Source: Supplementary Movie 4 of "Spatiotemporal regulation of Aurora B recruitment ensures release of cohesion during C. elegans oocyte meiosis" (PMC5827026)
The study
The authors examine how the cohesion holding sister chromatids together is controlled during the meiotic divisions of C. elegans oocytes. They combine mutants, immunostaining and live imaging of newly fertilised embryos.

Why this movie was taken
It tests a point mutation in the N terminus of HTP-1, a HORMA-domain protein of chromosome axes. The embryo expresses HTP-1 with tyrosine 8 changed to phenylalanine (htp-1 Y8F::6His) and lacks endogenous HTP-1 and its close relative HTP-2. Histone H2B::mCherry marks chromatin (white on black); no other structure is labelled. One embryo is shown in a single panel. Filming covers the interval between metaphase I and the first mitotic division. Embryos were dissected from the mother and imaged with a 60x lens as stacks of 9-12 sections 1 µm apart; the methods give 5 s intervals. How the stacks were displayed is not stated. No clock is printed. Printed scale bar 30 µm; its calibration is uncertain.

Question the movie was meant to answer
How do the chromosomes behave and segregate during the meiotic divisions and up to the first mitosis in this mutant?

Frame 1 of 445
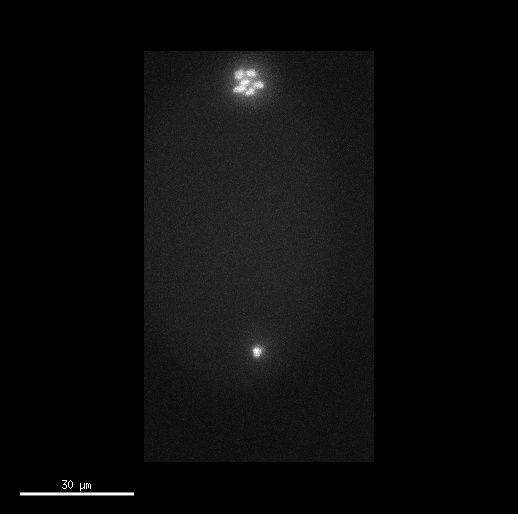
This is a newly fertilised C. elegans embryo finishing the oocyte's meiosis, with H2B::mCherry showing only its chromatin. Oocytes arrive here with six bivalents, each a pair of homologues joined by an off-centre crossover and by cohesion between sister chromatids. Known work shows that HTP-1 and HTP-2 on the long arms recruit LAB-1, which keeps Aurora B (AIR-2) to the short arms. Cohesin is therefore cleaved only there at anaphase I, separating homologues; the long-arm cohesion holds sisters together until anaphase II. Each division discards one chromosome set into a polar body, and the maternal and paternal pronuclei then form and meet for the first mitosis. With HTP-1 Y8F as the only HTP-1/2 protein, the test is whether sisters stay paired through meiosis I and part cleanly in meiosis II.

The oocyte is now probably at metaphase I. Six separate, compact chromatin bodies lie close together at one end of the embryo, five around a central one, as expected of a metaphase I plate seen nearly end-on. Six bodies rather than about twelve suggests that homologues are still linked, so the mutant protein probably supported crossovers. The single dense spot far away is the sperm chromatin, still condensed and waiting near the presumptive posterior.

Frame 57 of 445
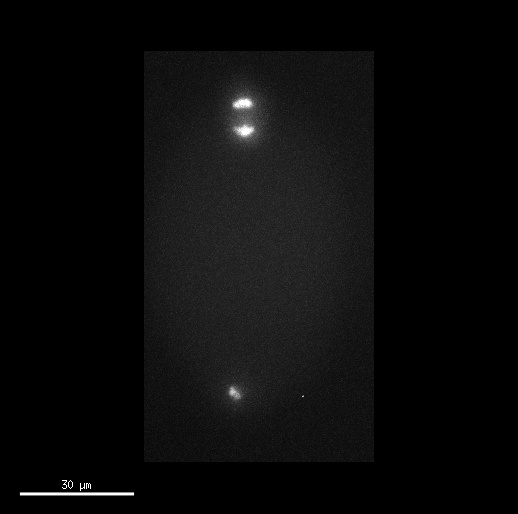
The oocyte has entered anaphase I and is pulling its homologues apart. The six bivalents first drew into a tighter rosette, still seen end-on, then resolved within about 45 s (at the stated 5 s interval) into two sets along the embryo's long axis. The spindle therefore probably swung from lying parallel to the cortex to perpendicular, as wild-type meiotic spindles do, putting one set near the cortex for the first polar body. The sets then moved steadily apart to roughly 7 µm by the bar.

Separase has presumably cut short-arm cohesin, and in other C. elegans oocytes microtubules growing between the sets push them apart. The two masses are similarly bright, with no obvious lagging chromatin, so Y8F permits an orderly first division. Whether sisters remain joined is unresolved, because chromosomes within each set are merged. The sperm chromatin remains compact, and its displacement, shared with the oocyte chromosomes, is probably mostly embryo drift.

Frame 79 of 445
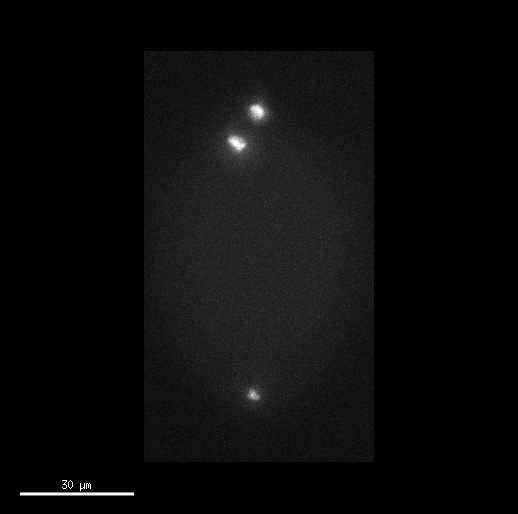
The oocyte has completed anaphase I movement and is probably in telophase I. Its chromosome sets parted from about 7 to 10 µm by the bar in roughly 55 s (at the stated 5 s interval), then held that spacing, suggesting that elongation of the central spindle has ended. The outer set has rounded up and is probably being packaged into the first polar body, although without a membrane marker its extrusion cannot be seen.

As elongation ended, the line between the sets tilted about 30°. The inner set shifted opposite to both the outer set and the sperm chromatin, so simple sideways drift cannot explain this; spindle pivoting or embryo rolling could.

No chromatin bridge or straggler appears, so Y8F has allowed clean bulk separation. Each set stays a single compact mass, which fits paired sisters but does not prove cohesion. The inner chromosomes and sperm chromatin remain condensed, consistent with cytoplasm still in meiosis and heading directly into meiosis II.

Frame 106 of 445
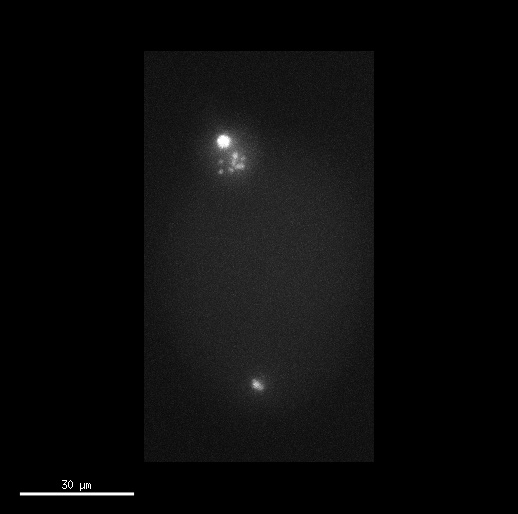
The oocyte has entered the interval between meiosis I and II, and its retained chromosomes probably include sister chromatids that have already come apart. Over about 135 s (at the stated 5 s interval), the inner mass first loosened, then resolved into small bodies scattered across about 6 µm by the bar. Six dyads would be expected if cohesion held. At least eight bodies are now distinguishable, some well separated, so the compactness in my previous note no longer supports intact pairing. Overlap, or the two lobes of intact dyads seen apart, could still confuse the count.

A likely cause is that Y8F weakens HTP-1's protection of the long arms, letting Aurora B spread and separase remove their cohesin at anaphase I. Neither protein is labelled here.

The outer set stays dense and round, as expected of a first polar body. Its shorter distance from the inner chromosomes may reflect embryo rolling or spindle disassembly. The sperm chromatin stays condensed, so meiosis continues; no ordered metaphase II plate has formed yet.

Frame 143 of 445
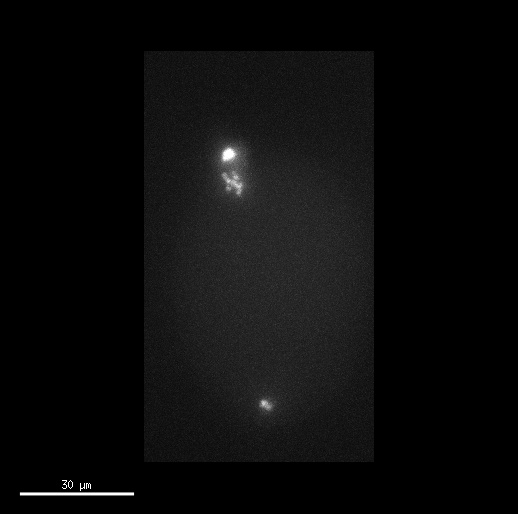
The oocyte is gathering its retained chromosomes again, probably as the meiosis II spindle assembles around them. Over about 185 s (at the stated 5 s interval), the outlying bodies rejoined the group during roughly the first half. The chromosomes then stayed clustered while rearranging, and now form an irregular, branched group. In C. elegans oocytes, spindles form without centrosomes, with microtubules and motors collecting chromosomes, so even single chromatids could be drawn in without being correctly attached.

Several small bodies remain distinguishable, and neither six clear dyads nor a tidy plate is evident. That still favours prematurely separated sisters: without cohesion they cannot build tension between opposite poles, so stable alignment should be harder. An oblique view of intact dyads, or a plate still forming, remains possible.

No division into two sets is visible, so anaphase II has not clearly begun. The sperm chromatin also remains condensed. Because it has moved in much the same direction as the oocyte chromosomes, most of their displacement is probably embryo drift, not spindle movement.

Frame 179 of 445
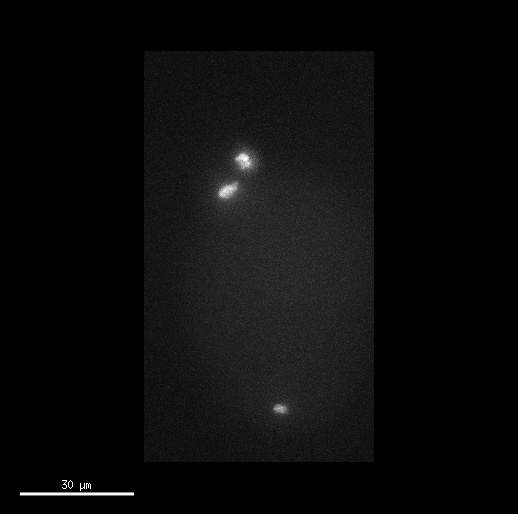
The oocyte has drawn its retained chromosomes into a compact meiosis II group, but has not visibly divided them. Over about 180 s (at the stated 5 s interval), the loose bodies first packed together, then within about 30 s around the midpoint became a dense, elongated mass, now about 6 by 3 µm by the bar. At the same step this mass moved opposite to both the first polar body and the sperm chromatin, so drift alone cannot explain it. Spindle pivoting, which in wild type accompanies spindle shortening before anaphase, or embryo rolling could.

This compaction weakens my expectation of poor alignment, yet it does not show that sisters are paired: spindle motors could gather loose chromatids just as tightly. With chromosomes merged, the mass could be a plate seen obliquely or a disordered cluster.

The polar-body chromatin now shows internal texture and was briefly ring-like, probably loosening or rearranging, though its lower brightness also makes detail easier to see. The sperm chromatin remains condensed, consistent with ongoing meiosis.

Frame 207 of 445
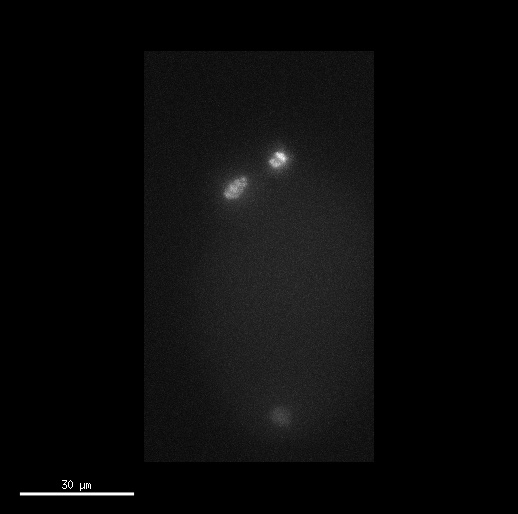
The embryo now appears to be leaving meiosis without having visibly divided its retained chromosomes a second time. The clearest sign is the sperm chromatin: compact until about 25 s into this 140 s interval (at the stated 5 s interval), it then rounded up, dimmed and spread to roughly 6 µm by the bar. Dilution of H2B through a growing volume fits decondensation into the paternal pronucleus as meiotic CDK activity falls, although defocus may add to the blur.

The maternal mass stayed single throughout: no gap ever opened along its long axis, and it only lengthened slightly, dimmed and became more granular, about 7 by 4 µm, probably as it too begins to decondense. Its total H2B signal fell by only about a tenth, too little for half the chromatin to have left, although bleaching and focus limit that measure. Failed anaphase II fits prematurely separated sisters, which offer no paired chromatids to pull apart, so all may enter one maternal pronucleus. A second set hidden along the viewing axis remains possible.

The first polar body jumped from about 10 to 13.5 µm away within roughly 15 s, reached about 15 µm, then eased back to 13.5. Because the inner mass did not split, this is not anaphase II; embryo rolling or polar-body movement is likelier.

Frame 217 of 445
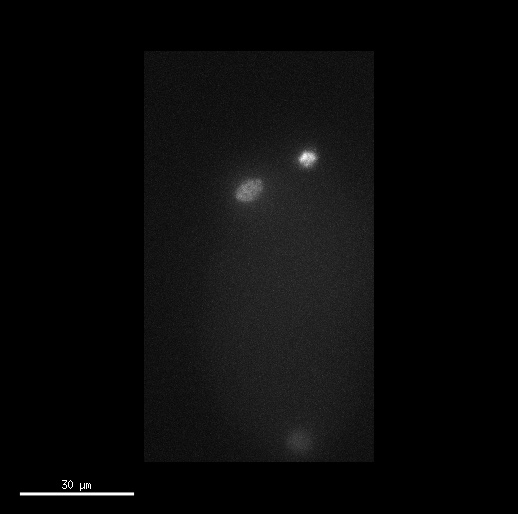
The retained maternal chromosomes are now probably being enclosed in a single pronucleus. Over about 50 s (at the stated 5 s interval) their mass widened from about 4.8 to 5.6 µm by the bar, dimmed slightly and changed from coarse clumps to a finer, smoother-edged oval, as expected when falling CDK activity lets chromatin decondense and a nuclear envelope re-form. This strengthens the view that anaphase II failed: no second set appeared, and the mass kept essentially all its H2B signal while it spread, so loose sisters probably share one pronucleus with excess maternal chromatin.

The first polar body's chromatin stays dense and brighter, its cleft closing or turning out of view. It ended about 4 µm farther away, mostly in the last 10-15 s. It, the maternal mass and the paternal chromatin all shifted sideways in the same direction by different amounts, so the embryo itself was probably moving or rolling; without inner division this is not segregation.

The paternal chromatin stays diffuse and also moved nearly 6 µm away from the maternal mass; embryo movement or cytoplasmic flow could explain this. Their roughly 67 µm separation exceeds a typical 50 µm embryo, so my bar-based sizes are probably overestimates.

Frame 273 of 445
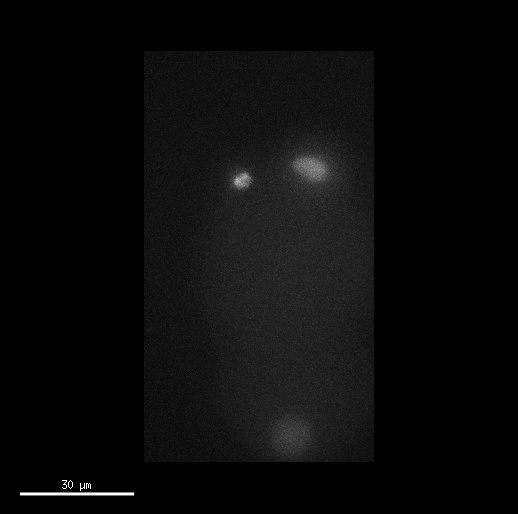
The embryo is now in the pronuclear growth phase, and its cortex has begun to contract. Faint H2B in the cytoplasm outlines the cell: its flanks, smooth at first, became dented about midway through this 280 s interval (at the stated 5 s interval), and by the last minute a shallow constriction drew in both sides between the two pronuclei, while the posterior end around the paternal pronucleus stayed smooth. In wild type, cortical contractions cease near the paternal pronucleus and culminate in a pseudocleavage furrow near the middle of the embryo (PMC2323969). This is probably its start, suggesting that the sperm-derived polarity cue works.

The paternal pronucleus grew from about 6.5 to 10 µm by the bar and the maternal one from about 7.5 to 9 µm, staying oval, probably through nuclear import. They remain about 70 µm apart, so migration has not visibly begun.

The maternal pronucleus and first polar body exchanged sides, overlapping and blurring midway, then regained nearly their original spacing. The embryo has therefore probably rolled about half a turn around its long axis. Rolling offered a side view, yet no second polar body appeared beside the single maternal pronucleus. This supports failed anaphase II, although the first polar body itself almost faded out of focus for a while, so the shallow stack could miss a deep body.

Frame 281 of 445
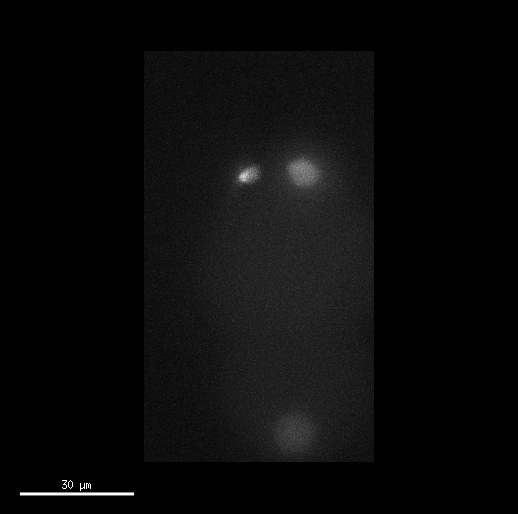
The maternal pronucleus is rounding up as it grows, probably because nuclear import is inflating its new envelope. Over about 40 s (at the stated 5 s interval) its chromatin changed from an oval of about 9 by 6.5 µm to nearly round, about 8 by 7.5 µm by the bar, and became more even. A turn of the embryo could also present the oval more end-on.

Meanwhile the cortex keeps constricting: the indentation between the pronuclei is sharper on the flanks, and a darker band now crosses the cytoplasm there, as expected of a deepening pseudocleavage furrow.

Some rolling is likely: the maternal pronucleus and first polar body converged from about 18 to 14 µm apart, the pronucleus moving mainly in the second half and the polar body in the last 10 s. Polar-body chromatin also looks longer and brighter at one end, which fits a changed view.

The paternal pronucleus stays round and diffuse, with little growth. The pronuclei are only about 2 µm closer, still nearly 70 µm apart, too little to call migration. The maternal chromatin remains single, with no second polar body, still consistent with failed anaphase II.

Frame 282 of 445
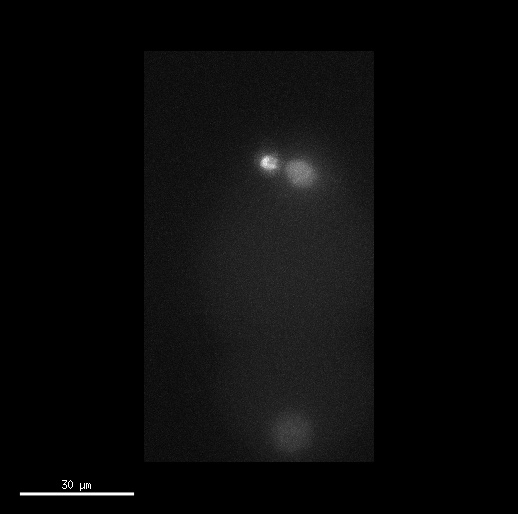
The embryo probably rolled abruptly, carrying the first polar body across the field while both pronuclei stayed in their growth phase. In one step (5 s at the stated interval) the polar-body chromatin moved about 6 µm by the bar, closing its distance to the maternal pronucleus from about 14 to 9 µm. Both pronuclei shifted only about 1 µm, together and the opposite way. That fits rotation: in C. elegans the first polar body is held in the eggshell, far from the long axis, whereas pronuclei lie deeper. The polar body also moved about 3 µm along the long axis, so some tilt or independent movement is likely.

The polar-body chromatin now looks rounder, with a cleft, probably the same mass seen from another angle, since 5 s is short for reorganisation.

The maternal pronucleus keeps its size and even texture, and the pronuclei remain nearly 70 µm apart, so migration has not begun. No second polar body is revealed.

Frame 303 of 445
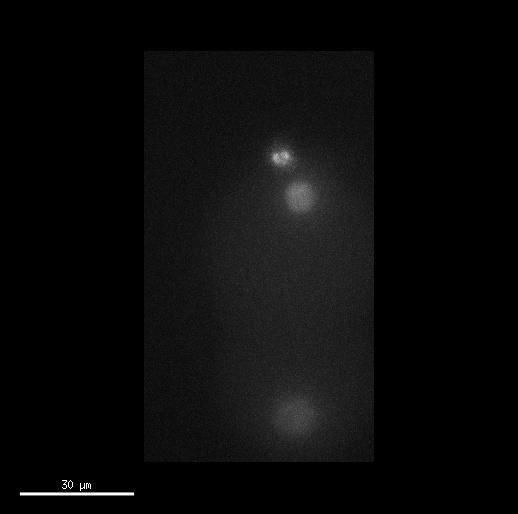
The pronuclei have probably begun migrating toward each other while the pseudocleavage furrow is at or near its deepest. The cytoplasm is visibly pinched on both flanks between them, with a dark band across it, as in wild type, where the maternal pronucleus migrates at the pseudocleavage stage (PMC2323969).

After about 15 s with little maternal movement, the maternal pronucleus left the anterior end and advanced about 6 µm by the bar toward its partner, while the paternal pronucleus moved about 4 µm the opposite way. Over about 105 s (at the stated 5 s interval) their spacing fell from about 68 to 57 µm. Drift cannot explain opposite movements, and tilting is unlikely to be the whole cause because the first polar body did not follow the maternal pronucleus.

In wild type, sperm-derived centrosomes grow microtubules along which dynein pulls the maternal pronucleus, while the same asters help move the paternal one toward the centre. Probably that machinery works here despite abnormal meiosis.

The maternal pronucleus was briefly elongated along its path, then rounded again; pulling or turning could explain this. As it departs, no second polar body is visible behind it, still consistent with failed anaphase II.

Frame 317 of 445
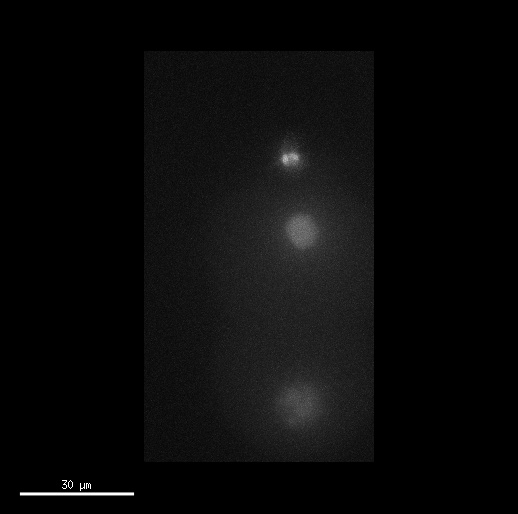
The pronuclei are now migrating toward each other faster, with the maternal one doing most of the travelling, and the pseudocleavage furrow between them is relaxing. In about 70 s (at the stated 5 s interval) their spacing fell from about 57 to 45 µm by the bar. The maternal pronucleus advanced roughly 9 µm, about half of it in the last 25 s, while the paternal one moved only about 3 µm, mostly earlier. The first polar body stayed at the anterior, so rolling or drift cannot explain this approach. Over the same time the flanks opened out and the dark band across the cytoplasm weakened, though a slight waist remains. That temporary ingression distinguishes pseudocleavage from cytokinesis.

In wild type, the maternal pronucleus also speeds up as it nears the sperm asters, where more microtubules are within reach of its dynein. The same is probably happening here, suggesting that abnormal meiosis has not disabled the paternal centrosomes. The maternal pronucleus is slightly elongated and its long axis tilts, perhaps from uneven pulling.

Its chromatin remains diffuse, so mitotic chromosomes have not clearly condensed. Only faint haze surrounds the first polar body; no distinct second polar body has appeared, leaving the failed anaphase II interpretation unchanged.

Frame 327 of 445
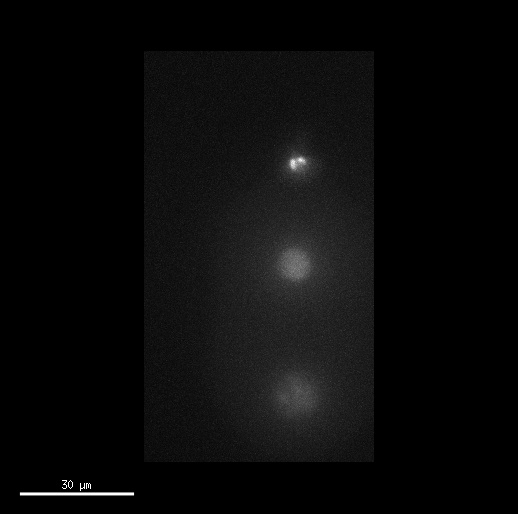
The pronuclei are closing at a sustained, if slightly uneven, pace, with the maternal one still doing most of the travelling. Over about 50 s (at the stated 5 s interval) their spacing fell from about 45 to 34 µm by the bar. The maternal pronucleus covered nearly 9 µm, more of it in the second half, while the paternal one advanced only about 2 µm. That asymmetry fits dynein reeling in the maternal pronucleus along sperm-aster microtubules, and would bring the two together in the posterior half, as in wild type.

The last waist has gone and the flanks are smooth again, so the pseudocleavage furrow has fully relaxed while the pronuclei are still apart. In wild type it relaxes around their meeting (PMC2323969), so this may be slightly early or ordinary variation.

The maternal pronucleus changed from a tilted oval to nearly round, so its earlier stretch was temporary, or was a view altered by rolling. Some rolling is likely, because the first polar body and the maternal pronucleus shifted sideways in opposite directions.

The paternal chromatin looks faintly mottled, but it is blurred, and neither pronucleus shows clear condensed chromosomes. No second polar body has appeared.

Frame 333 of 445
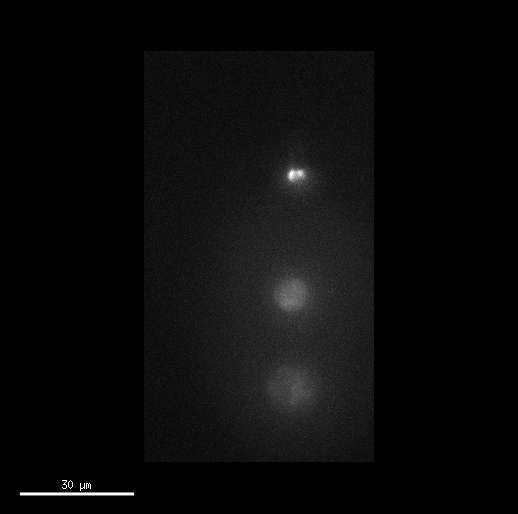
The maternal pronucleus is now in the fast phase of its migration, but it moves in bursts. Over about 30 s (at the stated 5 s interval) the spacing between the pronuclei fell from about 34 to 25 µm by the bar. The maternal pronucleus supplied nearly 8 µm of this, about 6 µm of it in the last 10 s, after stalling and briefly slipping back. The paternal one advanced about 2 µm more steadily. The stall and surge fit dynein losing and regaining hold of aster microtubules, then engaging more of them nearer the centrosomes, although neither is labelled.

The first polar body also shifted about 3 µm posteriorly, gradually, so embryo movement may add to the maternal travel, but it cannot explain the closing gap or the late burst.

The paternal pronucleus looks slightly larger and its mottling persists, perhaps continued growth with early chromosome condensation, or clearer focus. The maternal chromatin stays finely granular and single, so mitotic entry is not yet evident.

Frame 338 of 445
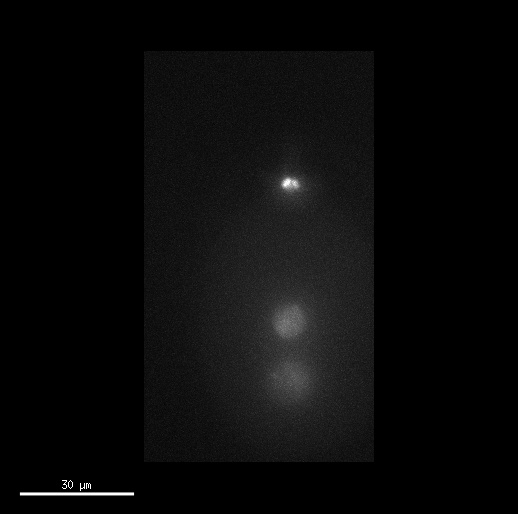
The maternal pronucleus is making its final approach to the paternal one, now with no stalls or backward slips. Over about 25 s (at the stated 5 s interval) their centre-to-centre spacing fell from about 24 to 16 µm by the bar, leaving roughly 5 µm between their edges, so they have not met. The maternal pronucleus supplied nearly 7 µm, moving fastest in the middle and slowing in the last step, while the paternal one advanced about 2 µm.

Sustained travel fits dynein now staying engaged with dense microtubules near the paternal centrosomes. The first polar body also crept about 2 µm posteriorly, so embryo movement may account for up to a third of the maternal travel, but not for the opposite paternal motion.

The paternal mottling has softened rather than sharpened, so my suggestion of early condensation is weakened; focus could explain it. The maternal chromatin stays evenly granular, with no resolvable chromosomes, so mitotic entry is still not evident.

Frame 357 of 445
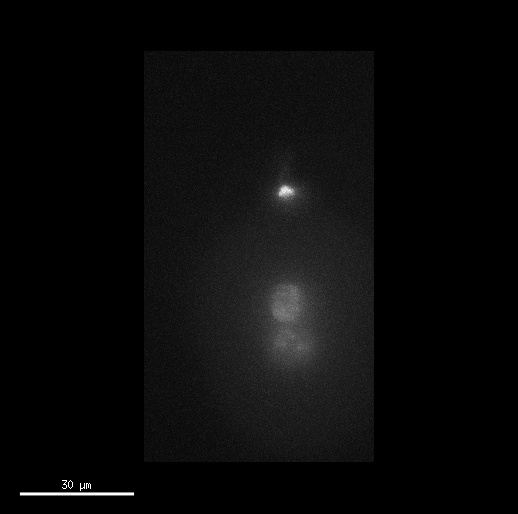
The pronuclei have now met, or nearly so, and are moving anteriorly as a pair. During the first 30 s or so (at the stated 5 s interval), the maternal pronucleus slowed to a halt while the paternal one kept coming, cutting centre-to-centre spacing from about 16 to 12 µm by the bar. Their edges then looked nearly in contact, and both travelled roughly 6-7 µm anteriorly, reversing the maternal direction. The first polar body did not move anteriorly with them, so drift cannot explain this. It fits wild-type centration, in which dynein pulls the paternal asters, and the pronuclei attached to them, toward the cell centre. The centrosomes therefore probably work normally.

The maternal pronucleus has lengthened to about 10 by 8.5 µm, perhaps from pulling or pressing against its partner. Its chromatin is coarser, and the paternal chromatin now shows distinct brighter patches. Together these suggest prophase condensation is starting, reviving the idea I weakened last time, though better focus could contribute. No individual chromosomes are resolved yet.

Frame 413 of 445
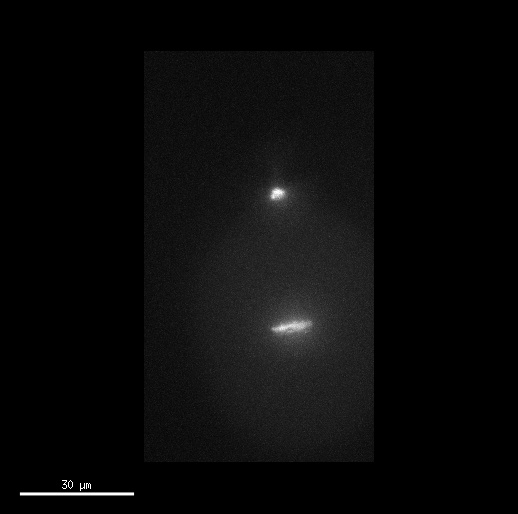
The zygote has entered mitosis and gathered both parents' chromosomes onto one metaphase plate. Over about 280 s (at the stated 5 s interval), the maternal and paternal chromatin first became coarser and threadlike, as expected of prophase. The two masses then merged into one irregular cluster around 140-185 s, implying nuclear envelope breakdown, and tightened fastest in the last 45 s into a straight plate about 11 by 2 µm by the bar.

The plate lies nearly across the embryo's long axis, so the spindle probably lies along it, as in wild type. The chromosomes first continued anteriorly about 2-3 µm, then moved about 4 µm posteriorly while the polar body barely shifted, fitting cortical pulling that displaces the spindle.

Such clean alignment suggests that the meiotic defect does not persist: mitotic cohesion is newly built during S phase without HTP-1. The maternal pronucleus may have contributed twelve chromosomes instead of six, but the merged plate cannot be counted. No second polar body is visible, and anaphase has not begun.

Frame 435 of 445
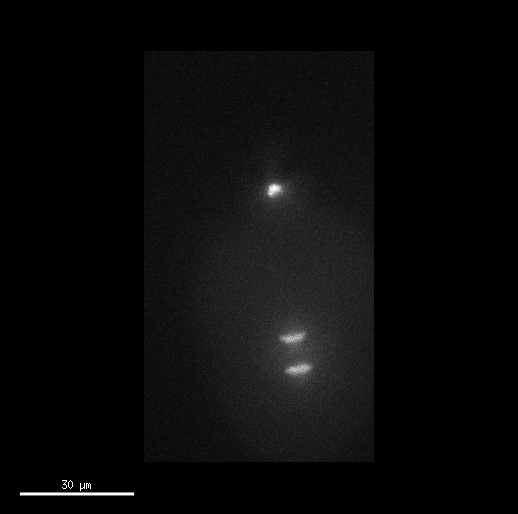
The zygote has entered mitotic anaphase, cleanly pulling apart the newly replicated sister chromatids. For about 55 s (at the stated 5 s interval) the metaphase plate moved nearly 4 µm posteriorly by the bar, while a small chromatin protrusion, perhaps a late-aligning chromosome, merged into it. The plate then split within about 20 s, and the two sets reached roughly 8 µm apart, slowing slightly.

The posterior set did almost all the travelling, while the anterior set stayed nearly still and the first polar body shifted only about 1 µm anteriorly at the end. This fits spindle elongation under stronger posterior cortical pulling, which in wild type involves GPR-1/2, LIN-5 and dynein and makes the first cleavage unequal.

The sets are parallel and similarly bright, with no visible bridge or laggard. Mitotic cohesion and its release by separase therefore probably work, supporting a meiosis-specific defect. Excess maternal chromosomes, if present, do not visibly disrupt segregation. No second polar body is visible.

